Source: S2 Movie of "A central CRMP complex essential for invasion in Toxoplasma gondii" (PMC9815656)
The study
The authors examine two large multi-transmembrane proteins of the parasite, CRMPA and CRMPB (Cysteine Repeat Modular Proteins). They tag them at their own genes, locate them, look for binding partners, and disrupt them to test their role in the parasite's life cycle.

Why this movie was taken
It follows the tagged proteins in live tachyzoites (RH strain) placed on human foreskin fibroblasts (HFF), to film host cell invasion. There are four image pairs: the top two are labelled CRMPA, the bottom two CRMPB. In each pair the left image appears to be transmitted light and the right one the fluorescence, apparently in inverted grey (darker means more signal). Signal is a Halo tag labelled with Janelia Fluor 646; it is in the extracellular part of CRMPA and at the C-terminus (cytosolic tail) of CRMPB. Widefield microscope, heated chamber. The printed clock reads 0 s in the first frame and 59 s in the last. No scale bar is visible.

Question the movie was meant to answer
Where is each protein's signal in the parasite over time, and does its distribution change as the parasite moves and meets host cells?

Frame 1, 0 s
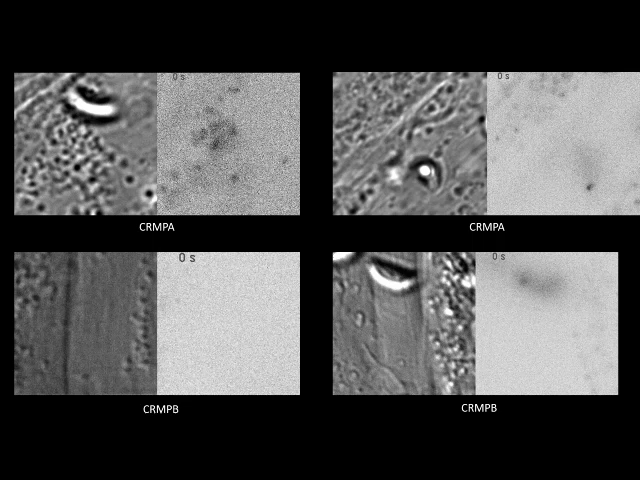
Toxoplasma tachyzoites are crescent-shaped, polarised cells that must enter a host cell to replicate. In work on this parasite, an actin-myosin motor under the plasma membrane drives gliding, while micronemes and rhoptries discharge at the apical tip. Microneme adhesins grip the host, and rhoptry proteins are injected to build the moving junction through which the parasite pulls itself in, usually within tens of seconds. Large membrane proteins such as CRMPA and CRMPB could act in sensing the host or in secretion, so the test is whether they sit at the apical end, and whether they stay or shift there during contact and entry.

At 0 s, three fields hold a refractile tachyzoite over or beside fibroblasts packed with granules; the other CRMPB field shows only host cells and no clear signal. None of the parasites shows a constriction that would mark entry. In one CRMPA parasite, a compact spot lies near one end, with faint haze along the body; the spot is probably at the apical tip, but gliding direction must confirm this. The CRMPB parasite has a weaker, blurred concentration toward one end, perhaps out of focus. In the other CRMPA field, the mottled signal overlies the host granules rather than the parasite, so it is probably host background.

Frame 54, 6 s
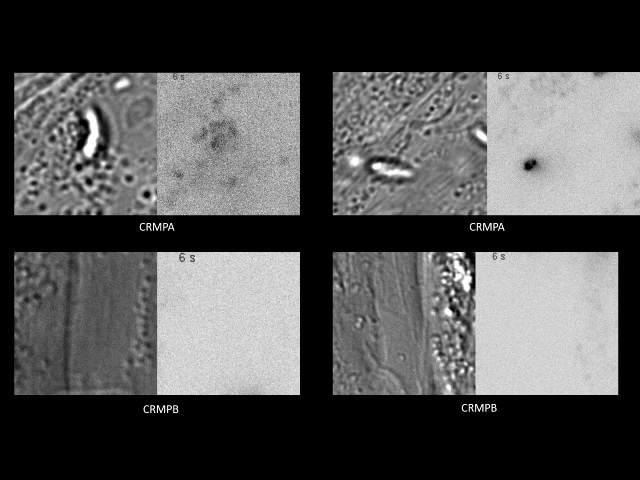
The CRMPA parasite with the compact spot goes from standing on one end to lying crescent-like on the fibroblast by 2 s, then glides lengthwise. It advances over half a body length from 4 to 6 s, which fits motor-driven gliding. A far stronger CRMPA spot appears at its leading, presumably apical, end at 4 s and is larger and two-lobed at 6 s. CRMPA may be gathering at the tip or reaching the surface there, though a tip tilting into focus could also brighten it. No constriction yet proves entry.

The weak early spot lay at the end that seems to become the rear, where a faint trace remains at 4 s, so my apical reading was probably wrong.

In the other CRMPA field, the parasite swings over the granules while the mottled signal stays put, supporting host background. The blurred CRMPB signal travels with its parasite, which has left clear view by 4 s; its stronger end trailed, so apical enrichment is unproven. In the other CRMPB field, a parasite is probably arriving at the edge.

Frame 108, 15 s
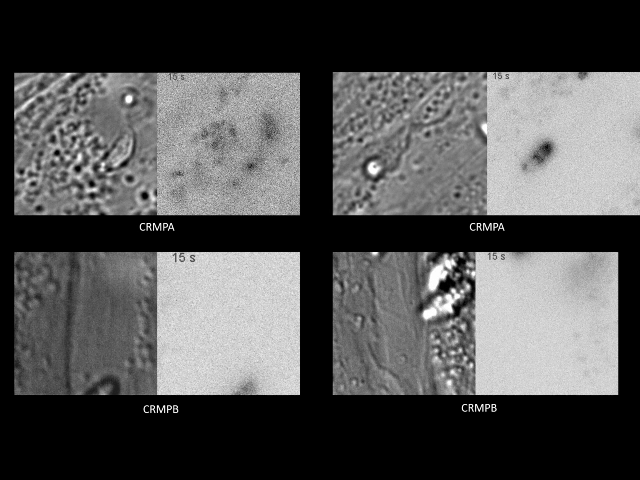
The gliding CRMPA parasite has probably begun entering the fibroblast. Its refractile body shortens at 8–11 s, is a round knob by 13 s and shrinks further by 15 s, as expected if the rear still stands outside while the front loses optical contrast inside the host. No constriction is resolved, and tipping upright could look similar. CRMPA stays compact until 11 s, then stretches ahead of the knob into a patchy, cell-length streak with a faint spot at its trailing end. The front pool may be spreading backward, but the body levelling into focus could explain this, which weakens my idea of gathering at the tip.

The other CRMPA parasite drops its halo and lies flat as a crescent by 15 s. Separate patches now mark both ends, while the host mottling stays put.

CRMPB signal overlies the edge-cut parasite, pole unclear. In the other CRMPB field, arriving parasites give only haze, without a clear tip spot.

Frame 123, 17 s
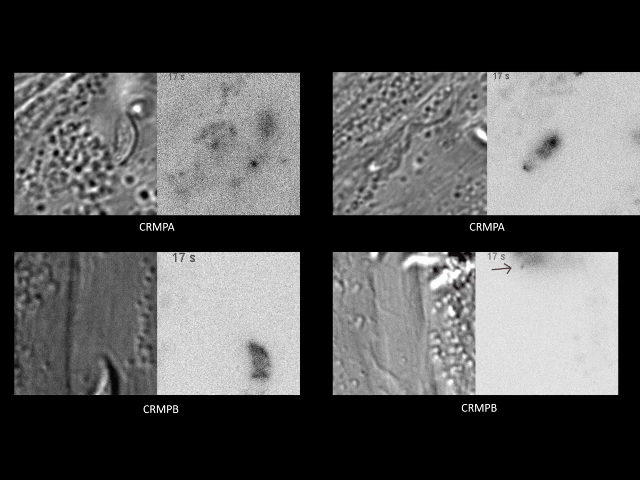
The first CRMPA parasite has probably slipped almost wholly into the fibroblast. Its refractile knob collapses to a speck by 17 s, as expected once host membrane encloses the rear, though a focus shift could exaggerate this. CRMPA remains in a cell-length streak ahead, darkest near its front. The weak rear spot, now sharper, coincides with the speck, so it probably marks the rear or the last entry site. CRMPA is therefore not confined to the front during presumed entry.

The other CRMPA parasite lies flat as a full-length crescent and pivots over the host while one end stays almost in place. A tight CRMPA dot sits on that nearly fixed end and a broad patch fills the swinging end. A parasite anchored by its rear would pivot like this, but polarity is not yet shown.

One CRMPB parasite advances into its field narrow end first, consistent with gliding. Its label is patchy along the body, without a dominant tip dot; its offset ahead of the body may reflect movement between channel exposures. In the other CRMPB field, the authors' arrow marks a small discrete dot beside the haze, possibly an apical tip coming into focus, but two parasites lie nearby and its owner is unclear.

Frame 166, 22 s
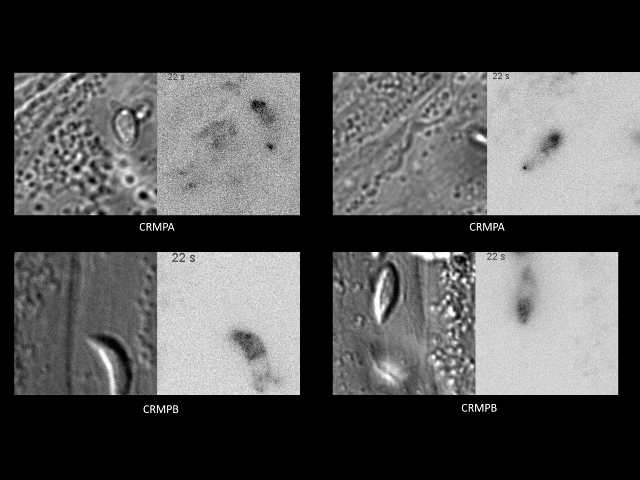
CRMPB now shows a small focus at a moving parasite's leading tip, the best evidence yet for apical placement. At 19 s the arrowed dot sits at the front of the label as the tachyzoite arrives narrow end first. By 22 s this parasite lies flat; a broader pool fills its front half and the dot is no longer distinct, perhaps through defocus rather than loss. In fixed parasites both CRMPs form a dot at the extruded conoid that vanishes once the moving junction forms (PMC9670195). The other CRMPB parasite advances along a curved path, suggesting circular gliding, with label densest in its front half and no tip dot.

One CRMPA parasite leaves its pivot point and moves off with its dot trailing at the rear. The opposite end gains a dark CRMPA focus at 22 s, beside a faint knob on the shortened body, so this is probably the apex, perhaps starting to enter. The rear dot was therefore present before entry.

In the other CRMPA field, the refractile speck vanishes and the dot stays exactly where it stood, at the trailing end of the label. That fits a rear just enclosed by the host and supports the inferred entry.

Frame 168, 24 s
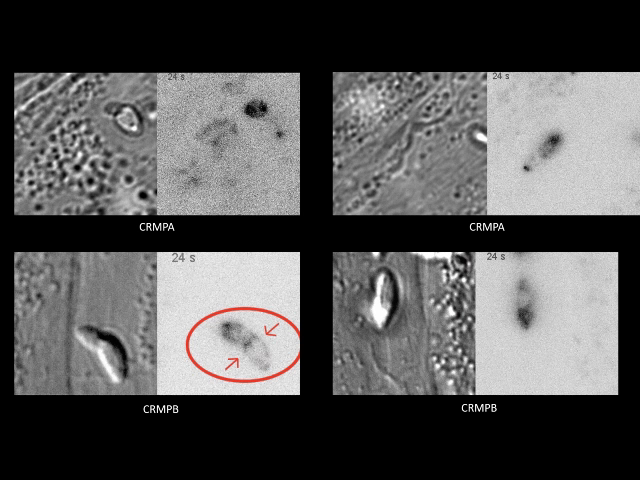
Two parasites have very probably begun invading, giving the movie's first clear constrictions. The curved-gliding CRMPB parasite was a smooth crescent at 22 s; by 24 s a waist pinches it roughly a third of the way back. One CRMPA parasite now has a small, low-contrast front lobe joined by a narrow neck to a larger refractile rear. In both, the front has lost contrast as expected if it lies inside the fibroblast and the body is squeezing through a moving junction of RON proteins and AMA1 (known from other work).

CRMPB remains strongest in the front lobe and weaker behind the waist. The authors' arrows flank the waist, where a small darker patch is visible, but no clear ring forms, so much CRMPB appears to pass through with the body. In the CRMPA parasite most label fills the entering front lobe, while the compact dot rides on the rear tip, still outside. CRMPA is thus at both poles as entry starts.

The other CRMPB parasite keeps its front pool; a kink near its leading end could be early entry or tilt. The other CRMPA label barely changes.

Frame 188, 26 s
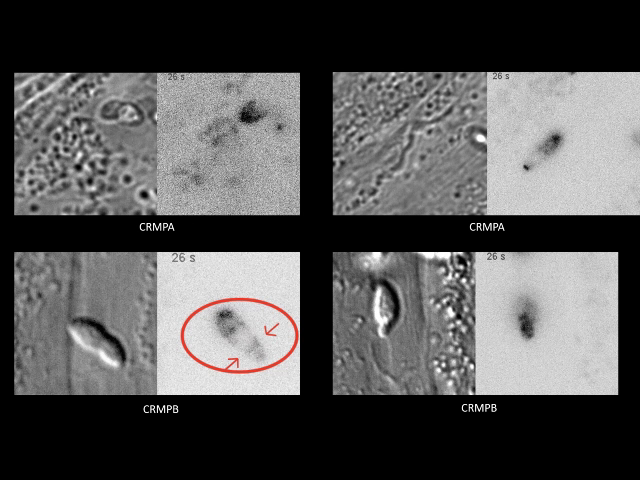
The constricted CRMPB tachyzoite is now about halfway or further into the fibroblast. Its waist has moved from roughly a third of the way back to behind mid-body, yet it keeps nearly the same place on the host while the front lobe lengthens ahead. That is how a host-anchored moving junction should behave, with the parasite's motor pulling its body through. CRMPB stays strongest in the front lobe. A faint patch between the arrows lies near the waist, so slight retention there is possible, but no ring forms.

One CRMPA parasite is doing the same. Its low-contrast front lobe has grown to about half the body and its neck has not moved on the host, which favours entry over tilt. Most CRMPA has gone in with the front lobe, and the dot is still carried on the rear outside.

The other CRMPB parasite has probably begun entering: its kink is now a small knob pinched off at the leading tip, and label extends into it. The other CRMPA label is unchanged, with its dot at the trailing end, as expected of a parasite already inside.

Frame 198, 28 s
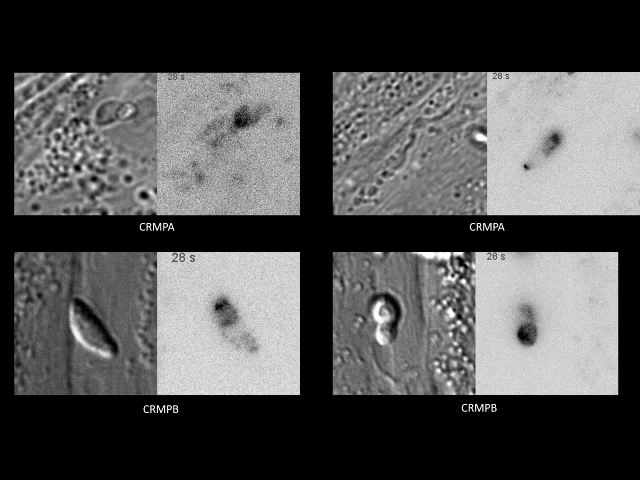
The first CRMPB parasite has probably finished, or almost finished, entering. Its waist is gone and the body is a smooth spindle again, with the front advanced by nearly half a body length as it swings. Entry then took no more than about 6 s, since the waist is absent at 22 s, present at 24 and 26 s and gone by 28 s. The rear still lies up to a quarter of a body length outside where the waist stood, so the last stretch may be unresolved or the junction may have shifted rearward, as capped junctions do in other work (PMC5101828). Sealing is not visible. CRMPB keeps a dark focus at the front and fainter label to the rear, with no ring or marked posterior cap, so the slight retention at the waist that I suggested looks less likely.

The other CRMPB parasite is now clearly invading. The knob has grown into a round front lobe while the waist holds its place on the host, and the front lobe carries most of the label.

One CRMPA parasite is about two-thirds in: its low-contrast lobe lengthens past a neck still fixed on the host, label advancing with it. The dot, fainter, sits just beyond the refractile rear. The other CRMPA label barely changes.

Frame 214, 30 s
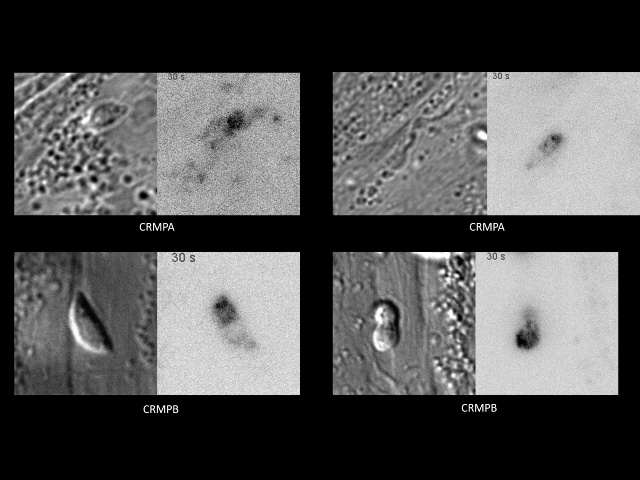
The second CRMPB parasite is still pulling itself through its junction: its front lobe is now at least as large as the rear one, while the waist holds its place on the host. CRMPB is densest toward the leading edge and weak behind, again without a ring at the waist.

One CRMPA parasite has almost finished entering, roughly 6–8 s after its front knob appeared. Its refractile lobe has shrunk to a tiny knob at the rear of a low-contrast oval that has advanced toward the host granules. The dot, which had followed the rear closely, has nearly stopped and now lies about a quarter of a body length behind it. CRMPA carried on the rear is probably being left outside, close to but not at the place where the neck stood.

The other CRMPA parasite abruptly loses its sharp rear dot, but the rest of its label pales and the host's own mottled signal blurs too, so defocus could explain this.

The first CRMPB parasite narrows and turns without advancing much, keeping its front-weighted label. It may be twisting, which in other work helps pinch off the host membrane after entry; sealing is not visible here.

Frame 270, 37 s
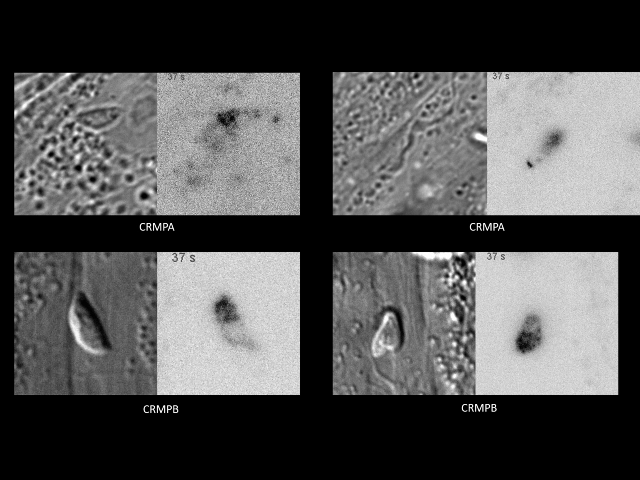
The second CRMPB parasite has very probably completed entry. Its rear lobe shrinks outside the waist at 33 s, and by 35 s the waist is gone, leaving a pear-shaped body, so entry took roughly 10 s from the first kink. The tapered rear, nearly a third of the body, still lies outside where the waist stood, so the junction may have slid back over it; sealing is not visible. CRMPB remains densest at the front, with speckled label reaching the rear. No ring or rear cap appears, so CRMPB seems to travel in with the body rather than collect at the junction.

CRMPA behaves differently. One parasite narrows into a low-contrast spindle and moves forward, while its dot stays put and the gap behind its rear widens slightly. The offset persists after the parasite slows, so it is unlikely to come from separate exposures. This dot rode on the rear before and during entry, so it was probably shed outside as the rear went in. MIC2, another surface protein, is in other work moved to the posterior pole and shed by proteolysis (PMC2858701), but whether CRMPA is handled alike is a guess. The other parasite's sharp dot is back in the same place from 33 s, so its loss was defocus.

The first CRMPB parasite barely changes, keeping its front-weighted label.

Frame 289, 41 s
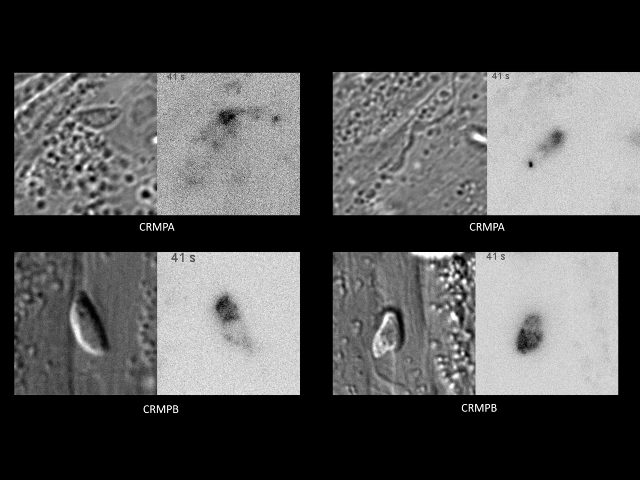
The parasites have settled: none advances, re-forms a waist or backs out from 37 to 41 s. This fits tachyzoites that have completed entry and stopped gliding, presumably now inside a vacuole, although vacuole membrane and sealing cannot be seen.

Both CRMPA dots keep their places. One remains separated from its parasite's rear while the main label stays at the front, so the gap is stable and not a lag between exposures. Persistence without obvious spreading suggests CRMPA held in a membrane remnant or a deposit at the entry site, since freely released protein should disperse within seconds.

CRMPB remains front-weighted in both parasites, with faint speckled label behind and no dot left outside.

My contrast between the two proteins needs a caution. CRMPA is tagged in its extracellular part and CRMPB on its cytosolic tail, so the CRMPA dots could be a cleaved ectodomain, and similar shedding from CRMPB would be invisible here.

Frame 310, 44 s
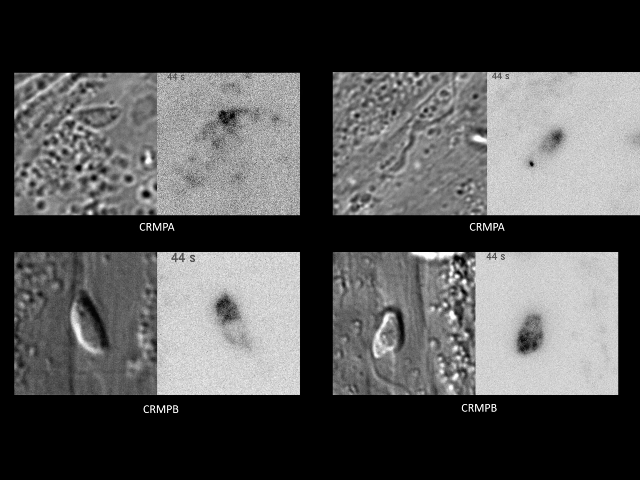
The four parasites stay settled: none advances, turns or re-forms a waist, which fits tachyzoites that have finished entering and whose motor is no longer pulling them forward.

The only possible change is in the CRMPA dot left behind the parasite beside the host granules, which is fainter at 44 s while the label at that parasite's front stays strong. CRMPA could be dispersing or being taken up from the entry site. However, this is a single exposure step in a noisy field, and a slight focus change or drift of the remnant would look the same, so I do not count it as loss yet. The other CRMPA dot remains sharp and in place, which still supports material held at the entry site.

CRMPB remains front-weighted in both parasites. In the pear-shaped one it looks clumped rather than smooth, so some CRMPB may be in internal vesicles or organelles, though widefield images cannot separate these from the surface.

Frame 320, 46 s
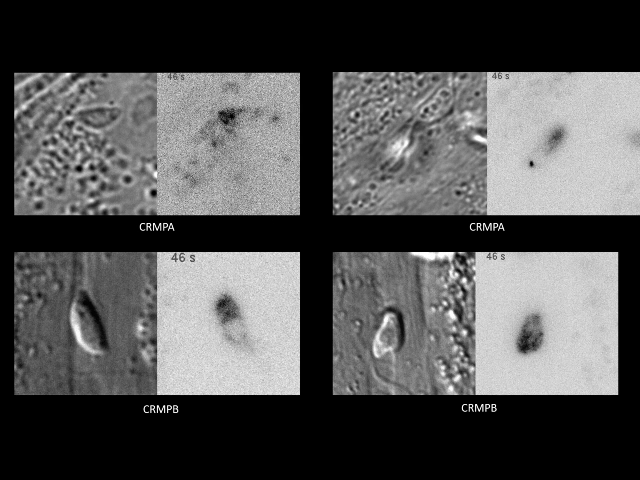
The parasites remain at rest, with no advance, new waist or withdrawal, as expected of tachyzoites that have finished entering.

The one abrupt change is in the CRMPA field with the sharp dot, where a bright refractile patch appears over the host just where the CRMPA label lies. The parasite probably did not move: its dot keeps its place and the main label only narrows and pales slightly. The rest of the host monolayer is as sharp as before, so a focus shift is unlikely. A second glow appears beside the other refractile body, and similar glows have crossed this field before, so loose, out-of-focus material passing above the monolayer is the simpler reading. Either way, CRMPA has not visibly redistributed.

The other CRMPA dot is distinct again, so its dimming at 44 s was noise or focus, not loss. CRMPB stays front-weighted in both parasites, and the clumps in the pear-shaped one are unchanged, so internal vesicles remain possible.

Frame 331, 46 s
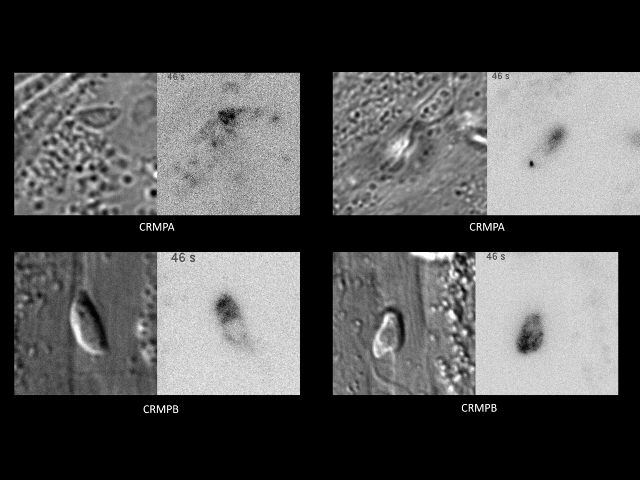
The parasites and both CRMP signals show no change, and the clock still reads 46 s, so this is the same recorded moment held on screen. It therefore adds no evidence that the tachyzoites are at rest or that the CRMPA dots persist, and the refractile patch over one CRMPA parasite still rests on a single time point. If it is material passing overhead, the next exposure should show it moved or gone.

The state at this moment is as described: one CRMPA dot lies behind its parasite's rear and the other at the trailing end of the main label, while CRMPB is weighted toward the front in both parasites. The pear-shaped parasite's CRMPB is visibly patchy, so internal pools remain open.

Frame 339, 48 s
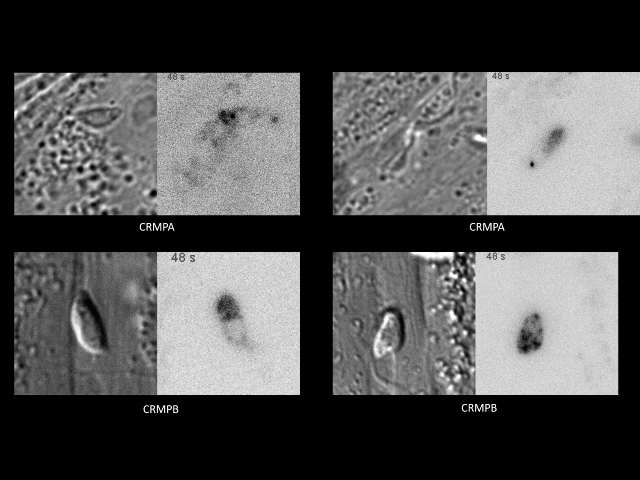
The parasites remain at rest, and the latest exposure suggests that the 46 s change in one CRMPA field came from something passing over it rather than from the parasite. The large refractile patch is gone, leaving a smaller glow near the front end of the CRMPA label, and the second glow beside the other refractile body has also vanished. That suits material drifting past; host detail is if anything slightly softer than at 46 s, so returning focus does not explain it. The CRMPA label and its trailing dot have not moved, supporting material left near the entry site. The tapered outline along the label was already there at 44 s and merges with a host edge, so it does not identify the parasite.

The other CRMPA parasite and its separated dot have not moved, while its front pool looks cleft into adjacent spots. The cleft is shallow but exceeds the noise, so it may be real.

CRMPB stays front-weighted. The pear-shaped parasite's clumps remain, so internal compartments are plausible, though surface patches would look similar in widefield. It also shows a small spot at its rear tip.

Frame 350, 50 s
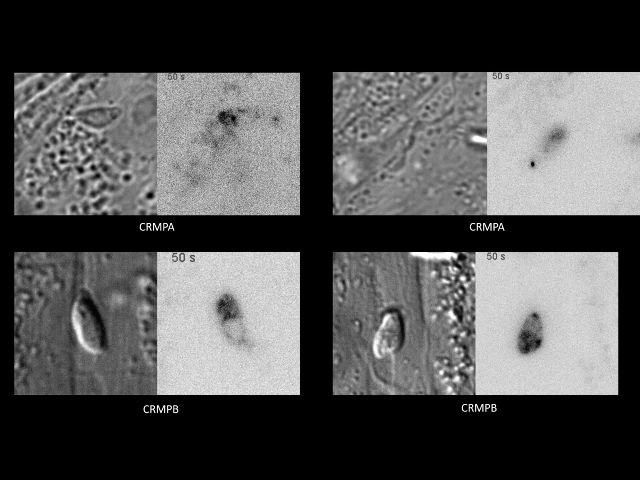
The parasites stay at rest. In one CRMPA field the transmitted image is softer, a real focus change, while a new glow at the edge is probably more loose material above the cells. The main CRMPA label is paler and blurred while the dot behind it stays compact and as strong as before. This continues a fade seen since about 37 s rather than a sudden step, so the parasite may be settling to another depth than the dot, or its label may be bleaching or dispersing.

The other CRMPA dot is slightly fainter, within its earlier fluctuations, so loss is not established. Its parasite's front pool still shows a cleft, making two CRMPA pools more plausible.

CRMPB stays front-weighted. The pear-shaped parasite's rear-tip spot, first seen at 48 s, persists and is slightly stronger. The other parasite keeps the faint, speckled label around its rear half that it has shown since finishing entry, perhaps surface label; neither is a large redistribution.

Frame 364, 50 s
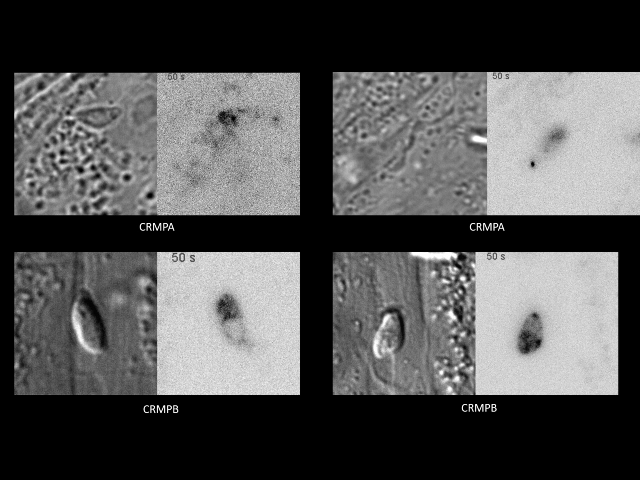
The parasites and both CRMP signals show no change, and the clock still reads 50 s, so this is the same exposure held on screen. It adds no evidence that the tachyzoites are at rest, that the slightly fainter CRMPA dot is being lost, or that the CRMPB rear features last.

The CRMPB spot at the rear tip of the pear-shaped parasite, so far seen at 48 and 50 s, matters most for the next exposure, because the rear is the last part to pass through the junction. If it lasts, it could be a small pool of CRMPB gathered where entry ended, or label that was always at the posterior pole and has come into focus. It touches the parasite's own label, unlike the CRMPA dot left beyond its parasite's rear, so it is not evidence that CRMPB is shed. Most CRMPB remains in the front half.

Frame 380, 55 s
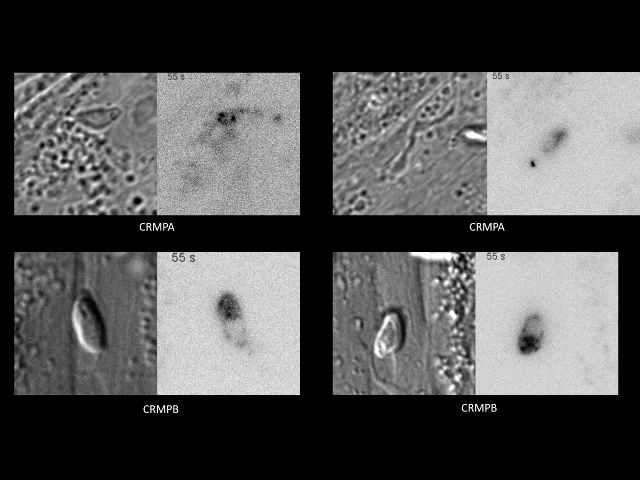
The parasites remain at rest inside or under their hosts, and the rear-tip CRMPB spot does not hold up as a lasting pool left by entry. In the pear-shaped parasite it is still clear at 52 s but no longer distinct at 55 s, leaving a thin rim around a paler rear half. Three successive exposures make it more than noise, but movement of the spot or of the focal plane could equally end it, and it is not evidence of shedding. The rim is more informative: the other CRMPB parasite still shows faint, speckled label around its rear half at 55 s. CRMPB is therefore probably present at low level along the parasite's periphery, with a denser, clumped pool at the front, though widefield cannot separate plasma membrane from structures just beneath it.

Both CRMPA dots keep their places. The one behind its parasite is faint but still present, which argues against rapid dispersal. In the same parasite the front pool is now plainly two spots with a deep gap between them, so CRMPA there probably occupies two separate compartments or patches. A faint CRMPA streak also runs from the pool along the body, so not all label outside the front pool was left behind.

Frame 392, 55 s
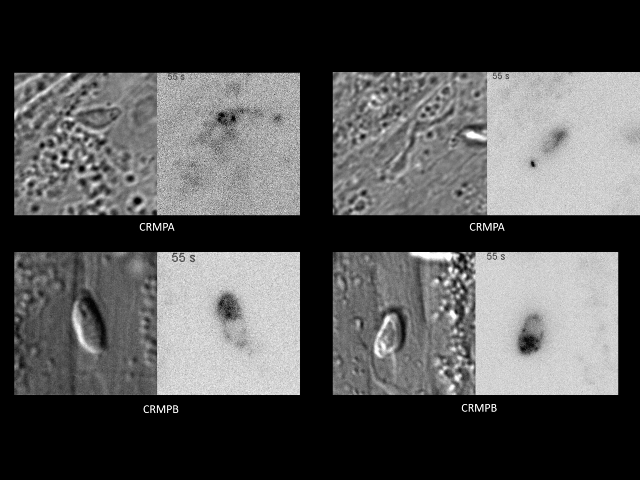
The parasites and both CRMP signals show no change, and the clock still reads 55 s, so this is the same exposure held on screen. It adds no evidence that the tachyzoites are at rest, that the CRMPA dots persist, or that the faint CRMPB rim is stable.

At this moment CRMPB fills the front part of both parasites, with a paler, rimmed rear half. In the more elongated one, a faint speck sits at the rear end of the label. The front label is offset from the body by a similar amount, so the speck probably lies at the parasite's own posterior tip rather than outside it. It is therefore not comparable to the CRMPA dot clearly separated from its parasite's rear, and is too weak to show CRMPB being left at the entry site.

